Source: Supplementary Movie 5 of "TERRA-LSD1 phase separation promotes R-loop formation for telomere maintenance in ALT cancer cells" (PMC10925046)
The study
The authors study the telomere repeat-containing RNA TERRA and the protein LSD1 at telomeres of human U2OS cancer cells, which maintain telomeres without telomerase (the ALT pathway). They use a chemical dimerizer, TFH, designed to link eDHFR-tagged LSD1 to Halo-tagged TRF1, a telomere protein.

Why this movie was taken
It is the TERRA knockdown condition (siTERRA, 100 nM, 24 h), to compare with cells without knockdown. One live nucleus is shown in three panels. Left: composite. Middle: mCherry-eDHFR-LSD1 (red; the supplement's label reads "LSD1 IDR", but the main text indicates the version lacking the disordered N-terminal region, ΔIDR). Right: Halo-GFP-TRF1 (green), marking telomeres. TFH was added after the first time point. The methods give spinning-disk imaging, 100x, maximum projections of z stacks, about 5 min between frames. The printed clock runs from 0 to 161 min. Scale bar 5 µm. The white box is an added annotation.

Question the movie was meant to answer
How do the LSD1 and telomere signals behave over time after dimerizer addition when TERRA is knocked down?

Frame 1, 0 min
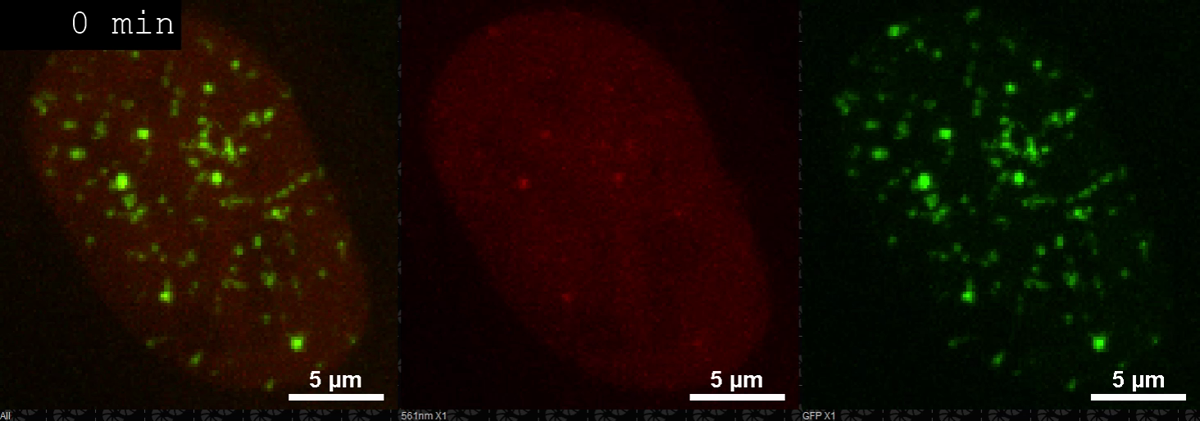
In this U2OS nucleus, chromosome ends are kept long without telomerase: in ALT cells, telomeres cluster, often with PML protein, and copy one another by homologous recombination. TERRA, transcribed from the chromosome ends, can pair with telomeric DNA as R-loops and bind proteins, including LSD1, a histone demethylase with a disordered N-terminal tail. Here TRF1, which binds telomeric repeats directly, carries Halo and GFP, so it is both marker and anchor. TFH should tether eDHFR-tagged LSD1, probably the form lacking that tail, to this anchor. With TERRA knocked down, the test is whether recruited LSD1 can still build up at telomeres and make them grow or coalesce, or whether that needs the RNA.

Before the dimerizer, the two proteins are largely separate. TRF1 marks dozens of telomeres throughout the nucleus, and their very uneven brightness fits the heterogeneous telomere lengths of ALT cells, though the brightest foci could also be several telomeres already clustered. LSD1 is spread through the nucleoplasm, with only a few faint spots, some matching the brightest TRF1 foci. Those may be slight pre-existing enrichment, though GFP bleed-through could look the same. Knockdown efficiency cannot be read from this frame, since TERRA itself is unlabelled.

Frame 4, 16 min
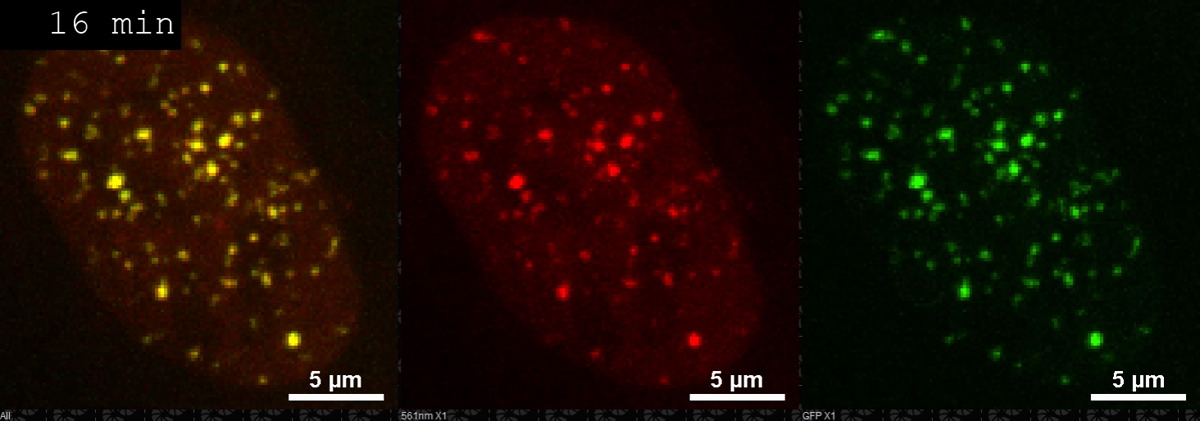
The dimerizer is now capturing LSD1 from the nucleoplasm onto telomeres. LSD1 first gathers faintly at the strongest TRF1 foci by 5 min, then climbs steeply, so that by 16 min most telomeres, including many dim ones, carry it. TRF1 shows no comparable rise, so bleed-through cannot explain this gain, though it could still explain the faint spots at 0 min. Bright TRF1 foci probably lead because they offer more Halo anchors. A nuclear protein generally crosses the nucleus in seconds, so the minutes-long rise probably reflects TFH entering the cell and reacting with Halo-TRF1 rather than LSD1 searching for telomeres.

Recruitment thus proceeds under TERRA knockdown, as expected for a chemical tether that bypasses RNA. Much LSD1 remains in the nucleoplasm. Telomeres shift slightly, but their TRF1 foci keep similar numbers and sizes, with no clear fusion. LSD1 is decorating existing telomeres so far; whether they will grow or coalesce remains open.

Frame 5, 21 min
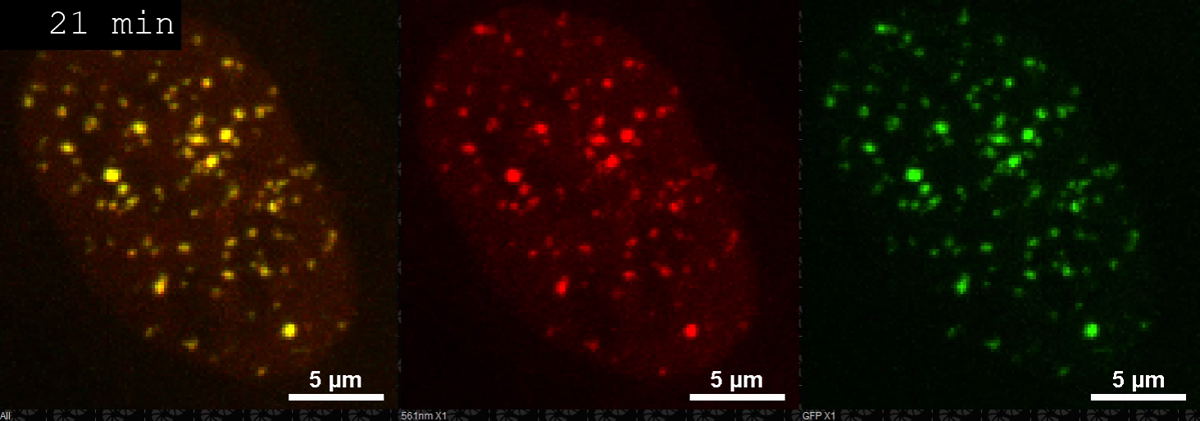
LSD1 loading continues, but less steeply than during the first quarter hour. Telomeres of every size gain: the brightest foci add roughly a sixth to their LSD1, and many dim ones carry more LSD1 relative to TRF1, although near display saturation the gain at the very brightest may be underestimated. The slowing probably means that accessible Halo-TRF1 sites are filling with dimerizer, or that capture and release of LSD1 are nearing balance. LSD1 is not obviously exhausted, since the nucleoplasm still holds a diffuse pool.

The telomeres mostly keep their arrangement and shift together, as expected if the whole nucleus moves a little. Small relative movements remain, consistent with constrained chromatin motion: one elongated focus near the nuclear centre shows its two lobes, about 0.7 µm apart, more clearly, while close neighbours elsewhere stay apart. No clear merger or growth of TRF1 foci accompanies the added LSD1. Five minutes is too short to rule out slow coalescence, so the effect of TERRA loss remains unsettled.

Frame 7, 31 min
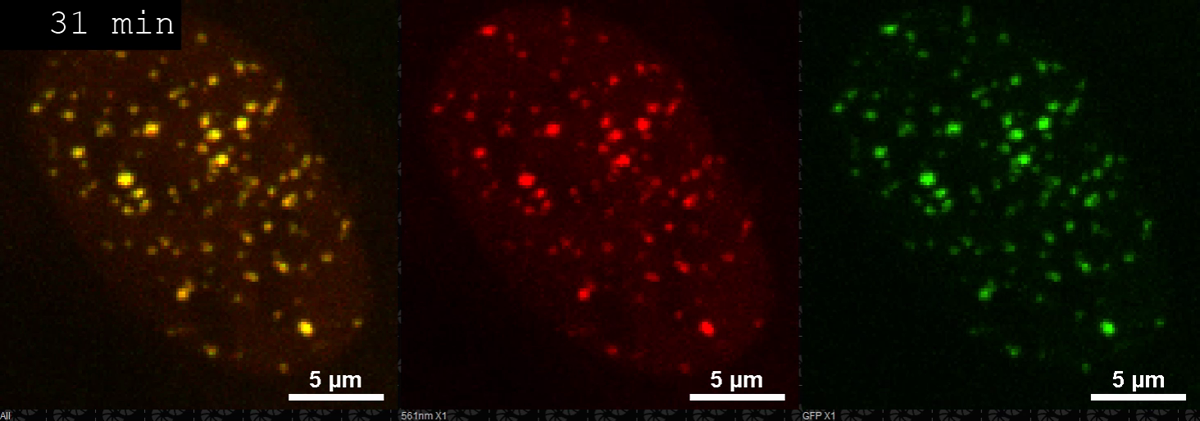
LSD1 recruitment is settling towards a plateau. Many small and medium telomeres become modestly richer in LSD1 relative to TRF1 over these 10 minutes, but far more slowly than during initial capture. Part of this shift may be GFP bleaching, because TRF1 dims slightly at several foci. A diffuse LSD1 pool remains in the nucleoplasm, so anchor sites or dimerizer are more likely than LSD1 supply to be limiting.

The telomeres still do not visibly coalesce. As the nucleus drifts, most foci keep their neighbours: the small group beside one of the brightest telomeres stays resolved, and the central bright foci remain separate. One elongated focus nearby becomes more compact, while another, lower in the nucleus, shows a distinct shoulder by 31 min. Such mixed changes fit local chromatin motion, or tilting of paired telomeres in the projection, better than progressive fusion. So far, LSD1 accumulation alone has not remodelled telomeres under TERRA knockdown, though slower effects remain possible.

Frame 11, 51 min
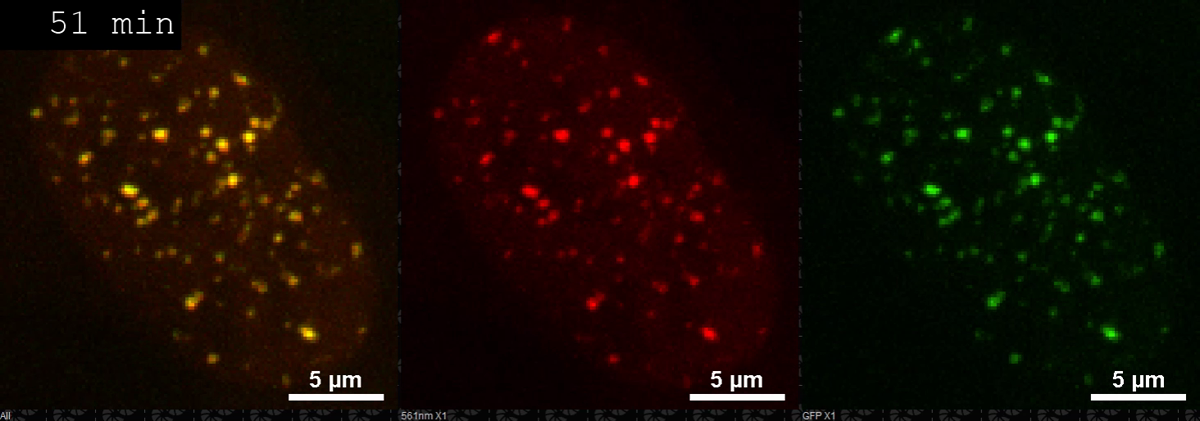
LSD1 recruitment has reached a plateau. LSD1 relative to TRF1 no longer rises at most telomeres, although both fade together: over these 20 minutes each loses roughly a fifth at the bright foci, the diffuse nucleoplasmic LSD1 weakens too, and some of the dimmest telomeres drop from view. Such shared fading makes bleaching or a change in focus likelier than LSD1 letting go. A diffuse pool still surrounds the loaded foci, so anchor sites, not supply, probably set the ceiling.

The telomeres move relative to one another but do not collapse together. Two bright central foci, about 1.4 µm apart at 31 min, separate to nearly 2 µm, mostly between 36 and 46 min, while two members of the small group beside the brightest telomere draw closer, almost touching. Foci in different regions shift by unequal amounts, and the adjacent nuclear edge seems to move inward, so mild nuclear deformation probably adds to local chromatin motion. Nearly an hour after capture began, tethered LSD1 has not driven sustained clustering under TERRA knockdown.

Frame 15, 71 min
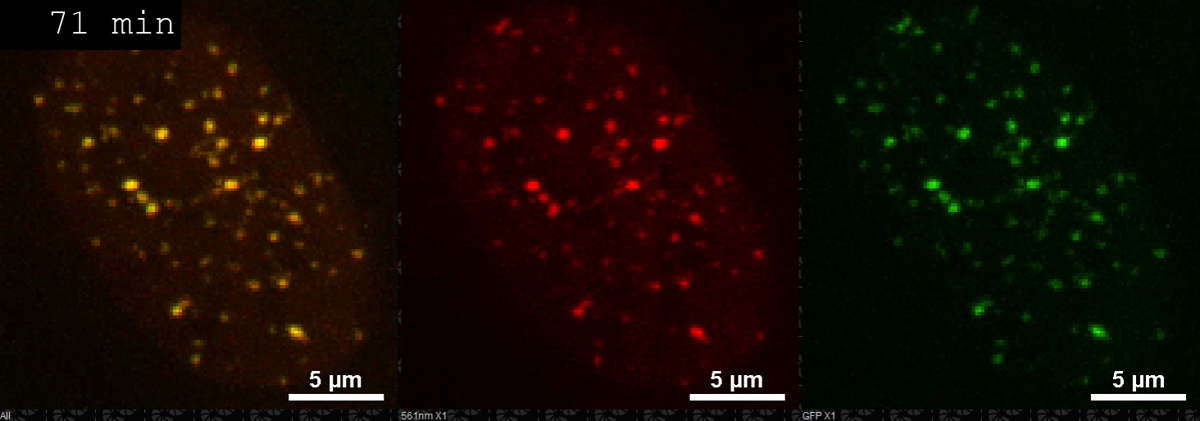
A few telomeres now make close, lasting contact, although the population as a whole stays dispersed. In the small group beside one of the brightest telomeres, two foci about 0.5 µm apart at 51 min become a single, brighter spot by 56 min and stay together through 71 min in both TRF1 and LSD1. This could be local fusion or stable pairing, but overlap in depth in the projection would look the same. The other members of the group remain separate, and the two-lobed focus lower in the nucleus keeps its shoulder.

Other foci do the opposite: one bright central telomere dims in both proteins and moves away from its bright neighbour, so no net clustering results. From about 56 to 61 min, a faint strand carrying TRF1 and LSD1 extends from another central focus, possibly stretched telomeric chromatin or a row of dim telomeres blurred by motion.

LSD1 stays level relative to TRF1, although both signals and the nucleoplasmic pool keep fading together. Sustained recruitment under TERRA knockdown has produced at most isolated contacts.

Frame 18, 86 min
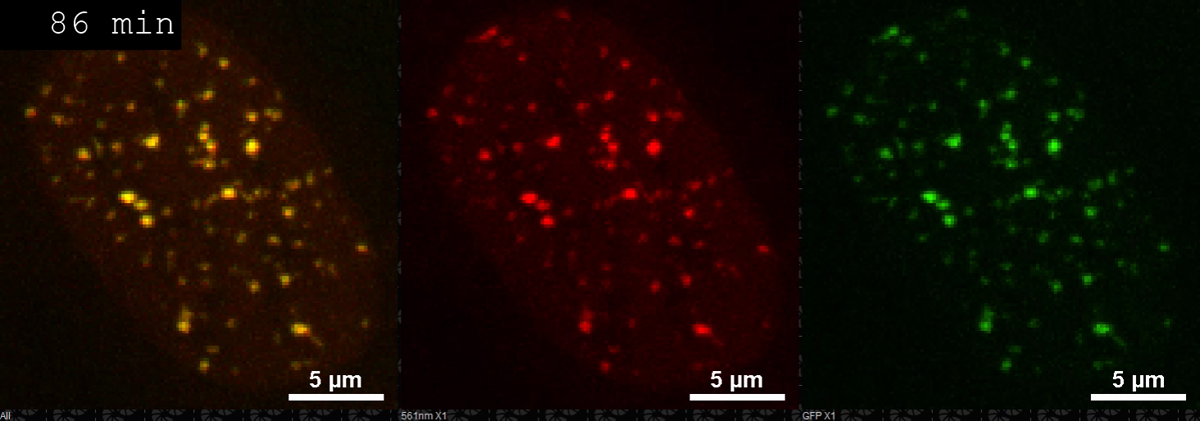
LSD1 stays at the same level relative to TRF1, while the telomeres keep moving without coalescing. Both signals and the nucleoplasmic LSD1 now brighten a little together, so the earlier fading was not simply irreversible bleaching; a drift in focus probably contributed. The whole nucleus rotates by about 4°, which explains much of the collective shift. The two-lobed focus lower in the nucleus turns further in the same direction, by roughly 30°, yet its lobes stay resolved: probably two neighbouring telomeres pivoting locally, or tilting in depth. The group in which two foci merged by 56 min remains a chain of three bright foci, and that merged focus stays single.

In a second group, a column beside a bright central telomere, the upper focus closes from about 1.1 to 0.7 µm from its neighbour, mostly after 81 min, and itself looks elongated. This is approach, not demonstrated fusion.

The strand at the central focus persists and now looks partly beaded, so motion blur alone is unlikely; aligned dim telomeres or extended telomeric chromatin remain possible. A short tail on a bright lower telomere also lengthens. Under TERRA knockdown, tethered LSD1 still produces no general clustering or growth.

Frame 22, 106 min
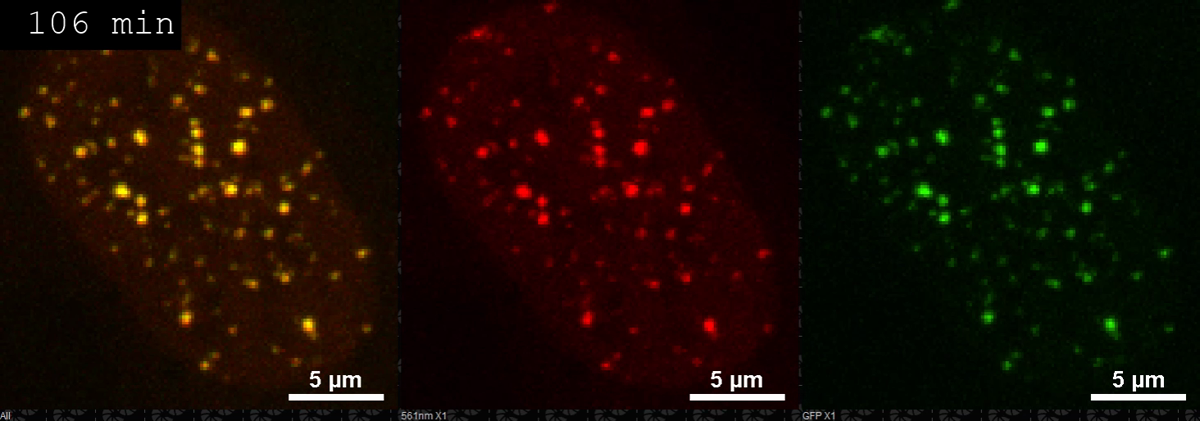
The telomeres keep making and loosening close contacts while LSD1 stays bound near its plateau, so the ALT telomeres remain dispersed rather than condensing into larger bodies. LSD1, TRF1 and the nucleoplasmic pool go on brightening together, which points to a change in focus or illumination rather than new recruitment. In the column beside the bright central telomere, the approach seen at 86 min reverses: the upper foci draw back from their neighbour (about 0.6 to 0.9 µm), while that neighbour moves closer to the lowest focus (about 1.0 to 0.7 µm). Most of this exchange is over by 101 min, leaving a straight column of still distinct foci. The three-telomere chain also opens (first gap about 0.8 to 1.1 µm), but its member that merged by 56 min stays single.

The strand at the central focus resolves into dim spots separated from it, favouring aligned dim telomeres over extended chromatin. The upper lobe of the two-lobed focus stretches, dims and nearly detaches by 106 min, while the tail at the bright lower telomere shortens to a stub. Both fit loosely associated telomeres or chromatin shifting position or depth. Under TERRA knockdown, tethered LSD1 evidently does not make most such encounters stick; probably local chromatin motion drives them.

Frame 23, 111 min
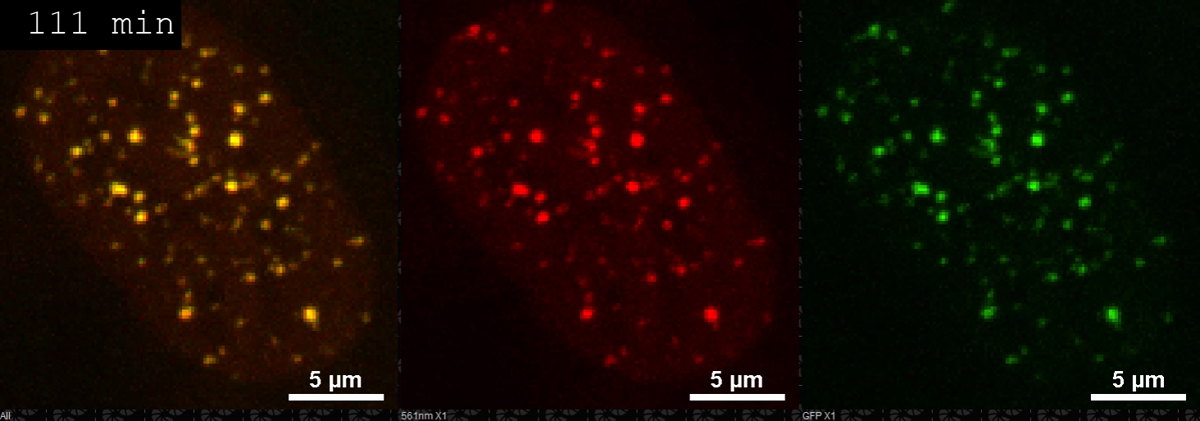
The telomeres continue to jostle in place without condensing, and LSD1 stays on them at its plateau, with a diffuse pool still in the nucleoplasm. Much of the movement is shared, because the nucleus turns by roughly 2° in five minutes.

Local motion adds to this. In the column beside one of the brightest telomeres, the third focus shifts sideways, so the straight line becomes a zigzag. Its gap to the lowest focus widens from about 0.65 to 0.8 µm, so the contact tightened by 106 min is already loosening. Conversely, the nearly detached upper lobe of the lower two-lobed focus comes back towards its partner (about 1.1 to 0.9 µm) and looks more compact, so that separation was not final either.

A dim spot that touched the bright central focus now stands clear, in line with the former strand, again favouring separate dim telomeres. Such reversals fit constrained chromatin motion, partly changing depth in projection, rather than progressive fusion under TERRA knockdown.

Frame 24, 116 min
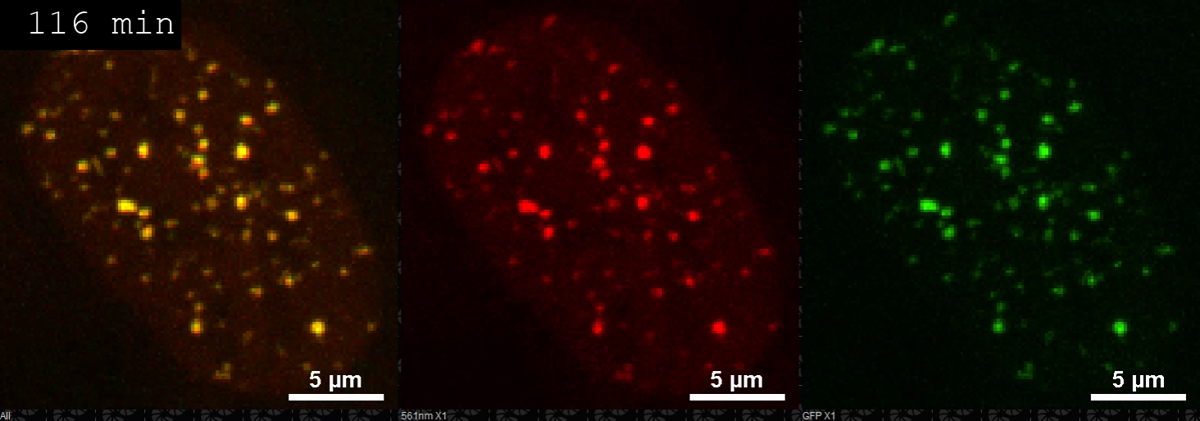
The nucleus mainly translates as a unit over these five minutes: its telomeres shift together by roughly 0.8 µm, with about 1° of further rotation, while LSD1 stays on them at its plateau. LSD1 sits less than 0.1 µm to the same side of TRF1 at most foci, much as it has since recruitment, so this is a fixed offset between the channels and not separation of the tethered proteins.

Beneath this shared motion, local changes stay small. In the column beside one of the brightest telomeres, the third focus becomes rounder and brighter as dim material beside it disappears, and it now almost touches the lowest focus (about 0.8 to 0.7 µm). A dim neighbour may have joined it, but a change in depth or less blur would look similar. The central strand resolves further into round spots, strengthening the case for separate dim telomeres, and the lower two-lobed focus stays open at about 1 µm. Under TERRA knockdown, this is at most one local contact, not general coalescence.

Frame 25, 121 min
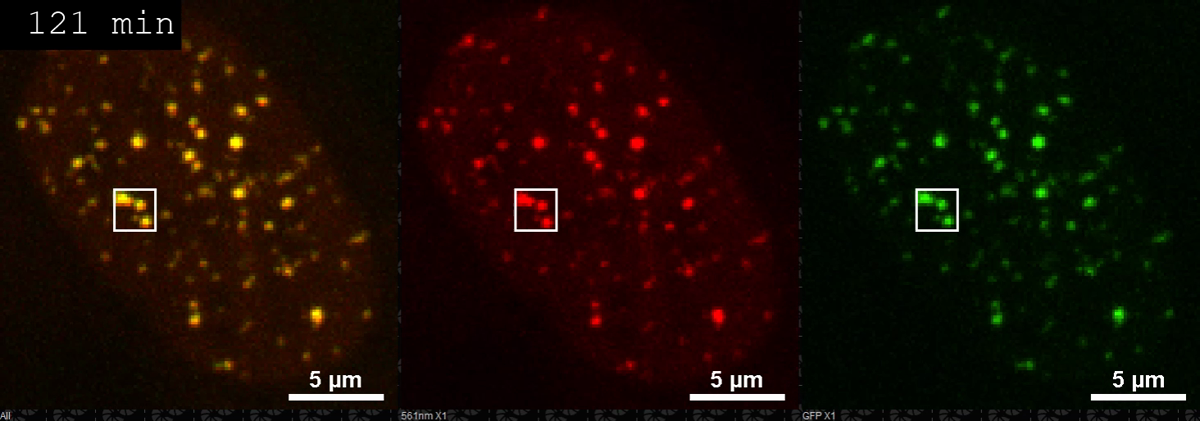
The telomeres keep exchanging neighbours rather than condensing, while LSD1 stays on them near its plateau. The nucleus accounts for most of the displacement, shifting by about 0.5 µm and turning by about 1°.

Local motion now splits the column beside one of the brightest telomeres into two pairs. Its second and third foci part from about 0.9 to 1.3 µm, while the upper pair tightens slightly and the lower pair stays close at about 0.7 µm. The third focus remains round and bright, so its contact has lasted another frame, but both partners are still distinct. The lower two-lobed focus narrows again, from about 1.0 to 0.8 µm.

The newly boxed group is the three-telomere chain in which two foci merged by 56 min. Its brightest member, elongated and perhaps two unresolved telomeres, closes slightly on its neighbour (about 1.0 to 0.9 µm between centres), so that they nearly touch. The third member, the product of that earlier merger, comes only slightly closer and remains separate. This is proximity, possibly exaggerated by projection, not demonstrated fusion under TERRA knockdown.

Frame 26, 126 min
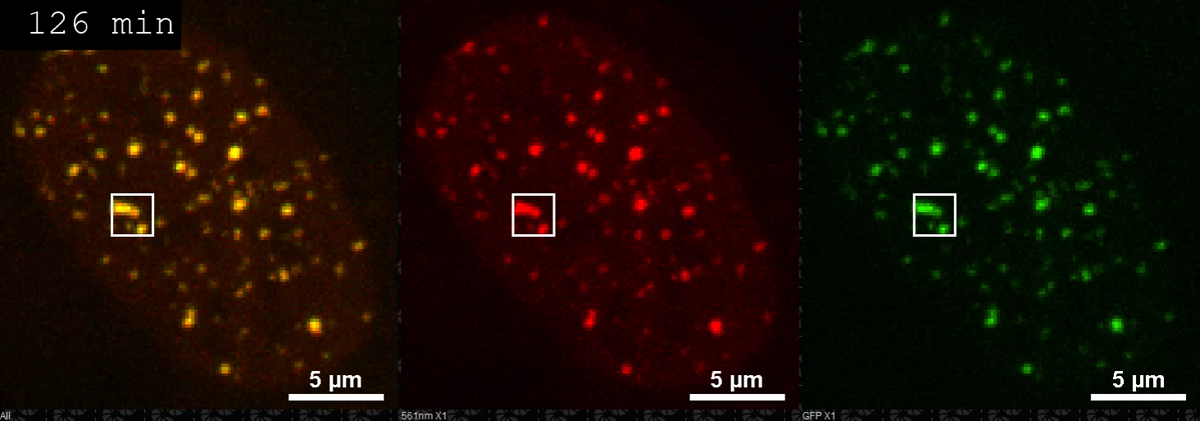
Several close telomere pairs tighten together, but the population as a whole stays dispersed and LSD1 holds its plateau. In the boxed group, the elongated focus and its neighbour, roughly 0.9 µm apart at 121 min, now run into one continuous bar in both TRF1 and LSD1. Because the bar is a rod about 1.4 µm long and 0.6 µm wide, not a round body, this looks like telomeres abutting end to end, or overlapping in depth, and not yet coalescing. The third member keeps its distance of about 0.9 to 1.0 µm.

The lower two-lobed focus also closes, from about 0.8 to 0.5 µm, leaving one elongated spot; it nearly detached at 106 min, so this contact may be temporary too. In the column beside one of the brightest telomeres, both pairs stay tight while the gap between them widens further, from about 1.3 to 1.8 µm. Local pairing with parting nearby fits chromatin motion better than a general LSD1-driven attraction under TERRA knockdown, though whether the boxed contact lasts now matters.

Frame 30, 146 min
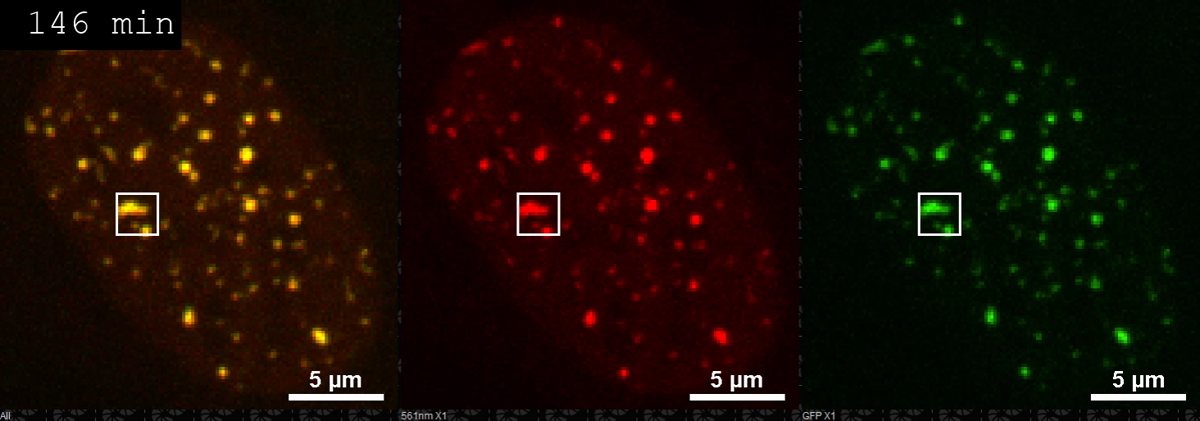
Some telomere contacts are now lasting, but the telomeres still do not condense generally, and LSD1 stays on them at its plateau. The boxed bar persists for the full 20 minutes in both TRF1 and LSD1, so the contact is more than a passing overlap. It keeps its length, about 1.4 to 1.5 µm, and does not round up, while the third member stays apart. Liquid-like bodies that truly fused would usually relax towards a sphere, so these are probably telomeres held side by side, with their chromatin limiting further merging; in other mammalian cells, tethering and slow motion keep telomeres from coalescing unless they are pulled together (PMC8988007).

The lower two-lobed focus reopens to about 0.7 µm at 131 min, then closes again and is a single short spot from 136 to 146 min. It keeps the combined LSD1 and TRF1 signal of both lobes, so the dimmer partner has joined or overlies the brighter one and has not faded away. In the former column, the upper pair becomes one spot by 136 min, looks elongated at 141 min and is compact again at 146 min: fusion, close pairing or overlap in depth. Its lower pair tightens, then reopens to about 0.6 µm. Several foci look stretched by 146 min, perhaps from movement during z-stack acquisition. Under TERRA knockdown, coalescence remains local and limited.

